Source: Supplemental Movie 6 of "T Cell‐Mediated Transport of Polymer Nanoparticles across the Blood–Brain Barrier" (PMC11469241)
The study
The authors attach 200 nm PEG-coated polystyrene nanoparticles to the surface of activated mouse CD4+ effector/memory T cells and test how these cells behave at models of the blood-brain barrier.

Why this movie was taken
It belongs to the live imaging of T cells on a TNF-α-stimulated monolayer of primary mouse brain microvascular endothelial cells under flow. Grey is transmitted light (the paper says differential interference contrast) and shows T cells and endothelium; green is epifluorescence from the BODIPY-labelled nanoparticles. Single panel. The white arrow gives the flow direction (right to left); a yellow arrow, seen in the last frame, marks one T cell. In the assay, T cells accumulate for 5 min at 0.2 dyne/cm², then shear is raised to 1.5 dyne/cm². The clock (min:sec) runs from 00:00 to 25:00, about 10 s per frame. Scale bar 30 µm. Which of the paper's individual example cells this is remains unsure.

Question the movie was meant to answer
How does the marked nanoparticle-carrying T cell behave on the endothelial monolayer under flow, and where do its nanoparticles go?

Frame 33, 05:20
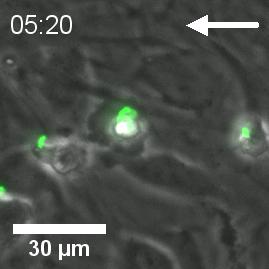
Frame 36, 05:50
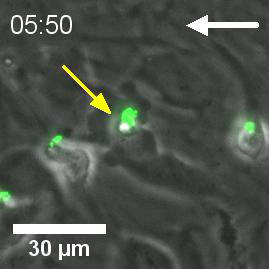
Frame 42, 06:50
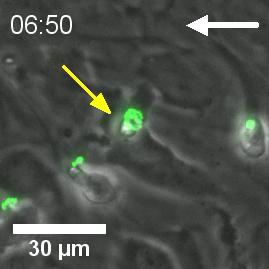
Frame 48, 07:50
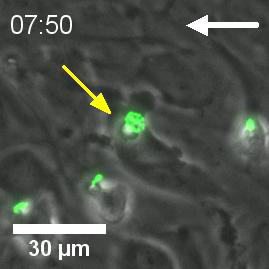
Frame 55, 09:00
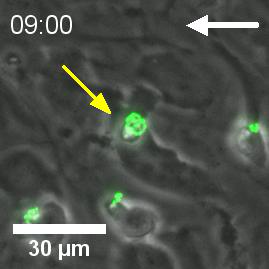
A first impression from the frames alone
A stalled T cell drives opposing fronts from one anchored rear. Seen: from 05:20 phase-dark, halo-free lobes appear on more than one side of the marked cell. By 06:50-09:00 one lobe runs along an endothelial ridge against and across the flow while another persists on the opposite flank; the BODIPY-loaded rear moves only about 1 µm at a time. The lobe toward the downstream crawler then collapses by 10:10. The neighbours that probably crossed each showed one dominant lobe and emptied into it within a few minutes. Inference: competing fronts may share actin and cell volume, so no single front wins and the rear is never pulled through. This polarity explanation differs from a narrow pore, a trapped nucleus or jamming cargo. The reverse is also possible: the cell may probe in several directions because its rear is already stuck.

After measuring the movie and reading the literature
Stalled T cell probes two ways while stuck
In one nanoparticle-carrying T cell, the rear stays stuck above a blood-vessel cell layer while flat protrusions spread in two directions for about four minutes, and it stays stuck for 15 more minutes after one of them collapses, so whether rival fronts contribute to the stall remains untested.

The tests that would decide cause could not be run: 3D imaging, actin or Rac reporters, and lobe counts against outcome in many cells. What follows is one cell.

The marked T cell rounds up and, from about 05:10, flattens; dark, halo-free lobes spread around a small bright rear carrying the nanoparticles. An upper and a lower-right lobe coexist from 05:50 to about 09:30. The lower-right one, running along an endothelial ridge, then collapses in 20-40 s. Part of its dark area overlies a corridor visible before the cell arrived, but its moving edge is new. The rear shifts 1.4 µm net over f42-62. The first reader's observation stands.

The inference that rival fronts keep the rear from being pulled through is not supported, and not excluded. Against it, the rear moves 0.4 µm net in almost 15 min after the lower-right lobe goes: losing that rival did not release the cell, in the one event available. This is not a clean removal test, because lobes persist at top and left, and later right. For it, upper and lower-right areas trend oppositely (rho -0.59 to -0.71), but each is one slow drift and frame-to-frame changes are never significantly opposed. A completing unmodified cell in Movie 5 appears to have lobes on two flanks at f68-70, but only for about 20-30 s and just 3-6 grey levels below control, and sector counts did not confirm it. It is weak evidence and shows nothing about fronts lasting minutes. The suggested contrast with completing neighbours is undecided.

The rear was not constant: the luminal body fell from 63 to about 10 µm² and later regrew, perhaps a near-crossing and partial return, perhaps partly optical.

The source paper shows this cell as incomplete diapedesis in Fig. S9, suggests that high particle load hinders it, and counts incomplete diapedesis in 18% of 582 modified against 3% of 278 control cells. The lobes are not analysed in the passages read. The same T cell type on this endothelium is known to send numerous protrusions across before the nucleus enters (PMC8121105), and competing fronts are known in neutrophil-like cells (PMC10150694).

The simplest reading is the reader's own alternative: the rear is held, by cargo, nucleus or adhesion, while the part below probes. The direction of cause is untested. What is left as new is the live timing of two lobes in one stalled cell, a modest detail of a reported behaviour.

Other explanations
1) Competing fronts keep the rear from passing (first reader). For: opposed slow trends, rho -0.59 to -0.71 over f36-62 or f42-62; luminal body is smallest during the two-lobe period. Against: each trend is a single drift; frame-to-frame changes run from -0.18 to +0.66 by baseline and radius, never significantly negative; over f70-150 levels correlate -0.03 or +0.54 by baseline; the rear did not pass after the lower-right lobe collapsed (1 of 1 event). Not excluded, because several upper-half lobes persist and could compete among themselves. About 8% as sole cause, 20% as contributor.
2) Bulky particle cluster or narrow pore (authors' suggestion). For: incomplete diapedesis 18% of 582 modified vs 3% of 278 control cells. Against: an unmodified cell does it too (Fig. S9 left). About 50% as cause of retention.
3) Trapped nucleus or failed uropod detachment: untested, about 35% as cause of retention.
4) Lobes are endothelial folds or gaps. For: pre-existing corridor and ridge; strong texture change at control spots. Against: fast new edges as the luminal body shrinks. About 10% for all lobes; likely for part of the lower-right one.

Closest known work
PMC8121105 (opened), nearest: CD4+ TEM cells on pMBMECs under flow send numerous protrusions into and across the monolayer before nuclear insertion, read as a search for sites. Same cells and endothelium; differs in fixed 3D EM and no stalled particle-bearing cell. Left as new: only the live timing of two lobes in one stalled cell. PMC11469241 (opened): same cell and stall; lobe geometry not analysed. PMC10150694 (opened): competing, stretch-coupled fronts in neutrophil-like cells in channels, one retracts; same idea, no endothelium. PMC2928276 (opened): TCR/Rac activation gives multiple lamellipodia, no uropod and less transmigration; here the uropod is kept. Abstract or opening only: PMC7265309 (retraction of competing protrusions in dendritic cells), PMC12757058 (seesaw protrusions), PMC10431918 (CD31 and uropod detachment).

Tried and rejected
Pre-arrival sector counts: controls up to 7-10 of 12 sectors dark. In Movie 5 the same counts did not confirm the lower-right lobe (its sector scored 2-3 µm² at f68-70, below the 6 µm² cut). Sector areas against cell-present frames are inflated by halo; used for trends only. First sector run failed on scale and segmentation. Frame-to-frame correlations depend on baseline and radius; no see-saw claimed. Neighbour at lower right, clean f36-44 baseline: 3-5 dark sectors at most, controls 3-4; its dark area is mostly in the upper-right to upper sectors, which fits 'one dominant lobe', while by eye dark flanks lie on both sides of its rear at f71-84. That contrast is neither established nor refuted.

